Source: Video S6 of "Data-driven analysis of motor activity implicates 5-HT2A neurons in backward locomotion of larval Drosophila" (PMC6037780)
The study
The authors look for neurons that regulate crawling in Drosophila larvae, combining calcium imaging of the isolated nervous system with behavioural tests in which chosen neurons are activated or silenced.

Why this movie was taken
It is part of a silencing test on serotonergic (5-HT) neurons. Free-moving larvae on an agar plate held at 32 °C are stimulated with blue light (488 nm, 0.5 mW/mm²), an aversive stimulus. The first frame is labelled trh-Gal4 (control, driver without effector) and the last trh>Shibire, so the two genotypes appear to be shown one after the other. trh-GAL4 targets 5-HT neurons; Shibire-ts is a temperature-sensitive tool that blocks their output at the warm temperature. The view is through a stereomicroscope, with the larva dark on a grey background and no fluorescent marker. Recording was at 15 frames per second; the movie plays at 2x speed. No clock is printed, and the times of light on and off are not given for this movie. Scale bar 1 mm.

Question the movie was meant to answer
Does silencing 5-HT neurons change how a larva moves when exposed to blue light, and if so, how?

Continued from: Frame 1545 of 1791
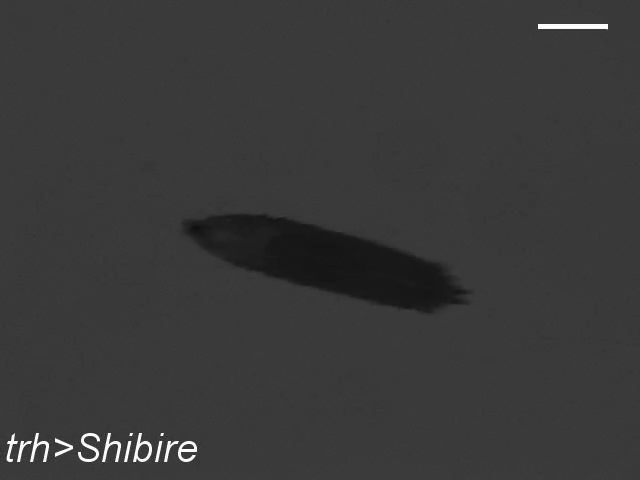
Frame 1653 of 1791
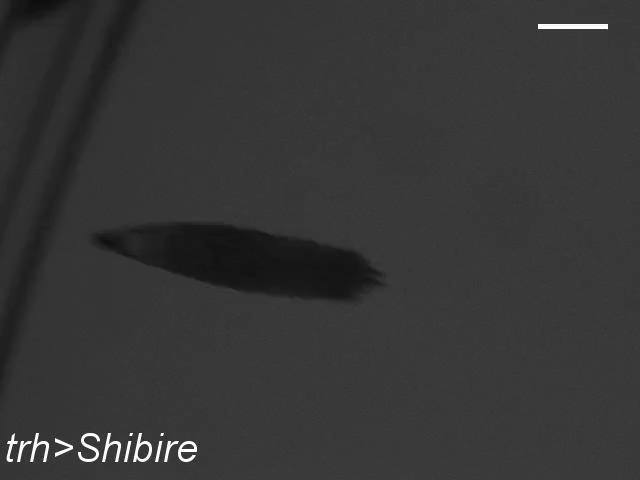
Motor circuits in the trh>Shibire larva keep driving fast forward crawling for several seconds after light-off. Measured against one faint agar mark, if it is the same one throughout, both head and tail advance about 4.4 mm in 72 frames. That is roughly 0.8–0.9 mm/s at 15 frames per second, versus about 0.5–0.6 mm/s in its own baseline and in the control's unlit straight runs.

The body passes in turn through a compact tail with a broad head, a narrow head, re-extended spiracles, a blunt head and a compact tail again. Blunt phases recur every 12–15 frames (about 1 s) through five strides of nearly 0.9 mm each. This rhythm was already established under light and is close to the control's 15–18 frames in the dark. What now stands out is the longer stride, perhaps helped by lingering arousal. Loss of serotonergic restraint could contribute if Shibire is effective, but one animal cannot show this, and silencing these neurons with tetanus toxin did not change distance crawled in the dark in other work (PMC2711092).

The trunk stays straight without casting, even as dark lines, perhaps the plate edge, appear close ahead.

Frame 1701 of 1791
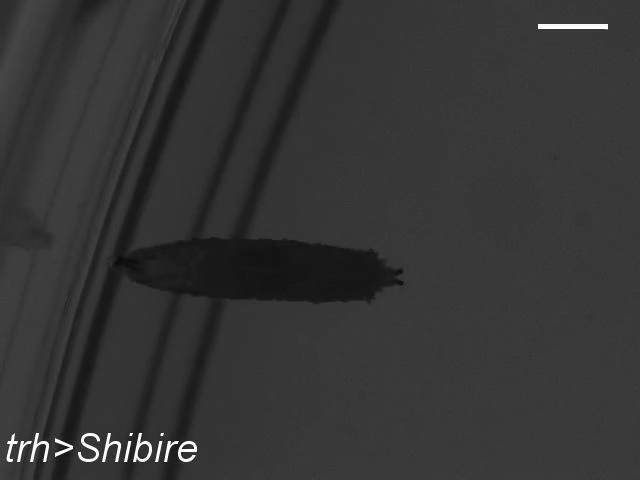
Motor circuits in the trh>Shibire larva keep up fast forward peristalsis with the light off, even as it crosses the dark lines that are probably the plate margin. Measured against the nearer line, head and tail each advance about 2.4 mm in 48 frames, roughly 0.75 mm/s at 15 frames per second. That is a little below the previous estimate but above this larva's baseline.

The tail compacts twice, 16 frames apart, suggesting about three strides of 0.8 mm each and supporting the shortened cycle. In the first compaction the head is still broad, whereas in baseline head blunting came about 8 frames before the next compaction. A new wave therefore probably starts almost as the previous one reaches the head, so less waiting between waves could raise the speed.

The body axis swings only about 5°, with no casting, pause or backing, so meeting the margin has not yet triggered visible turning. If Shibire is effective, this fast rhythm runs without serotonergic output.

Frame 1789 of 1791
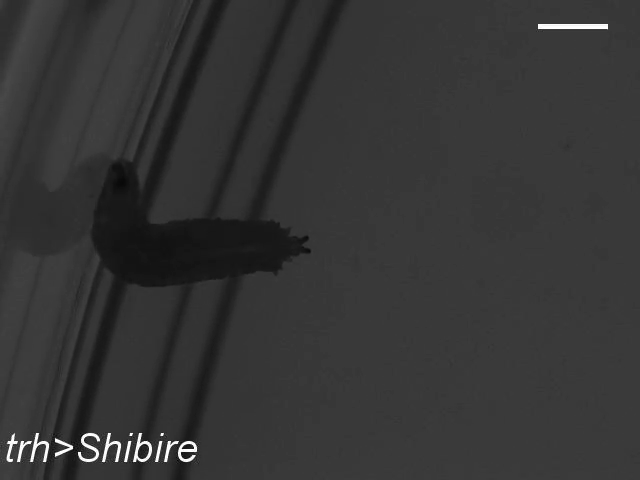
The trh>Shibire larva is stopped by the plate wall and switches from running to head casting, with the light still off. The head advances, bends to one side and then gains almost no ground, and a faint mirror-like image meeting it suggests a reflective wall. The tail moves up about 1.5 mm over 44 frames, then stays nearly fixed as the trunk shortens from about 4.1 to 3.4 mm, so forward waves have probably been suppressed.

The head draws in, reaches again to the same side at about 45°, withdraws, and within 15 frames (1 s) swings roughly 90° to the other side. Touch-sensitive neurons in the head probably trigger this by switching strong contraction between left and right anterior muscles.

The fixed tail and alternating sweeps resemble both the control's casting under light and this larva's own shorter bout just after light onset. If Shibire is effective, neither light-evoked nor contact-evoked casting needs ongoing serotonergic output. Other work likewise found the response to touch not increased by serotonergic silencing (PMC2711092). The movie ends before a new heading is established, and single larvae cannot settle the genotype effect.

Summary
Forward crawling combines tail-to-head waves of body-wall contraction with near-synchronous tail and head advance at stride start; asymmetric anterior contraction steers. Times assume 15 frames per second. The control crawled forward from 0 to 21 s, with strides mostly 1.0–1.2 s apart and straight runs at 0.5–0.6 mm/s. Blue light came on at about 21 s. Within about 1 s its head bent aside; it then cast from side to side, the tail nearly fixed for about 9 s, and by about 37 s left on a heading about 40° away. It crawled under light at about 0.4 mm/s with slower strides (1.4–1.8 s), stood still for about 1.6 s at light-off (about 41 s), then regained its quicker dark rhythm.

The trh>Shibire larva appears at about 60 s and crawled nearly straight at 0.5–0.6 mm/s. Blue light (about 81–101 s) also stopped it: within about 1.2 s it cast strongly to one side, then the other, its tail fixed for about 2.8 s, before taking a new heading. Strides then quickened to about 1 s. After light-off it reached 0.8–0.9 mm/s, then cast its head at the plate wall (about 116–119 s). Shibire's effect on serotonin release was not measured.

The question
The movie answers this partly. With serotonergic output presumably blocked, the larva still stopped, cast to both sides and turned about 1 s after blue light, as the control did. The visible differences are duration and what followed: the tail was held for about 3 s against 9 s, there was one sweep to each side against a bout of repeated reaching and casting (frames 317–541 versus 1213–1261), and it then ran with quick strides where the control's were slow. A UAS-Shibire control in the paper's Video S5 also cast for about 7 s. Silencing may therefore shorten the pause and favour an earlier return to running. However, this is one larva per genotype, and earlier work with tetanus toxin in serotonergic neurons found a stronger light response, with unchanged crawling in the dark (PMC2711092). Individual variation remains a sufficient explanation.

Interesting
1. The trh>Shibire larva cast for a shorter time under light than either control larva. Its onset and two-sided sweep are certain; a genotype effect is not. Score pause duration, number of casts and turn angle in many larvae of all control genotypes, at 32 °C and a cooler temperature.

2. Stride rhythm moved in opposite directions under light: slower in the control after casting, quicker in trh>Shibire. Other work shows that larvae change speed mainly through the gap between waves (PMC10409504), and the control's standstills between lit strides fit this. Confidence in the rhythms is good, in the cause low. Measure segment contractions frame by frame, or image motor neuron calcium with serotonergic neurons silenced.

3. After light-off the trh>Shibire larva covered 0.8–0.9 mm/s with a rhythm little faster than the control's in the dark, so longer strides made most of the difference. Confidence is moderate, because agar landmarks are faint. Track many larvae before, during and after light on a marked plate.

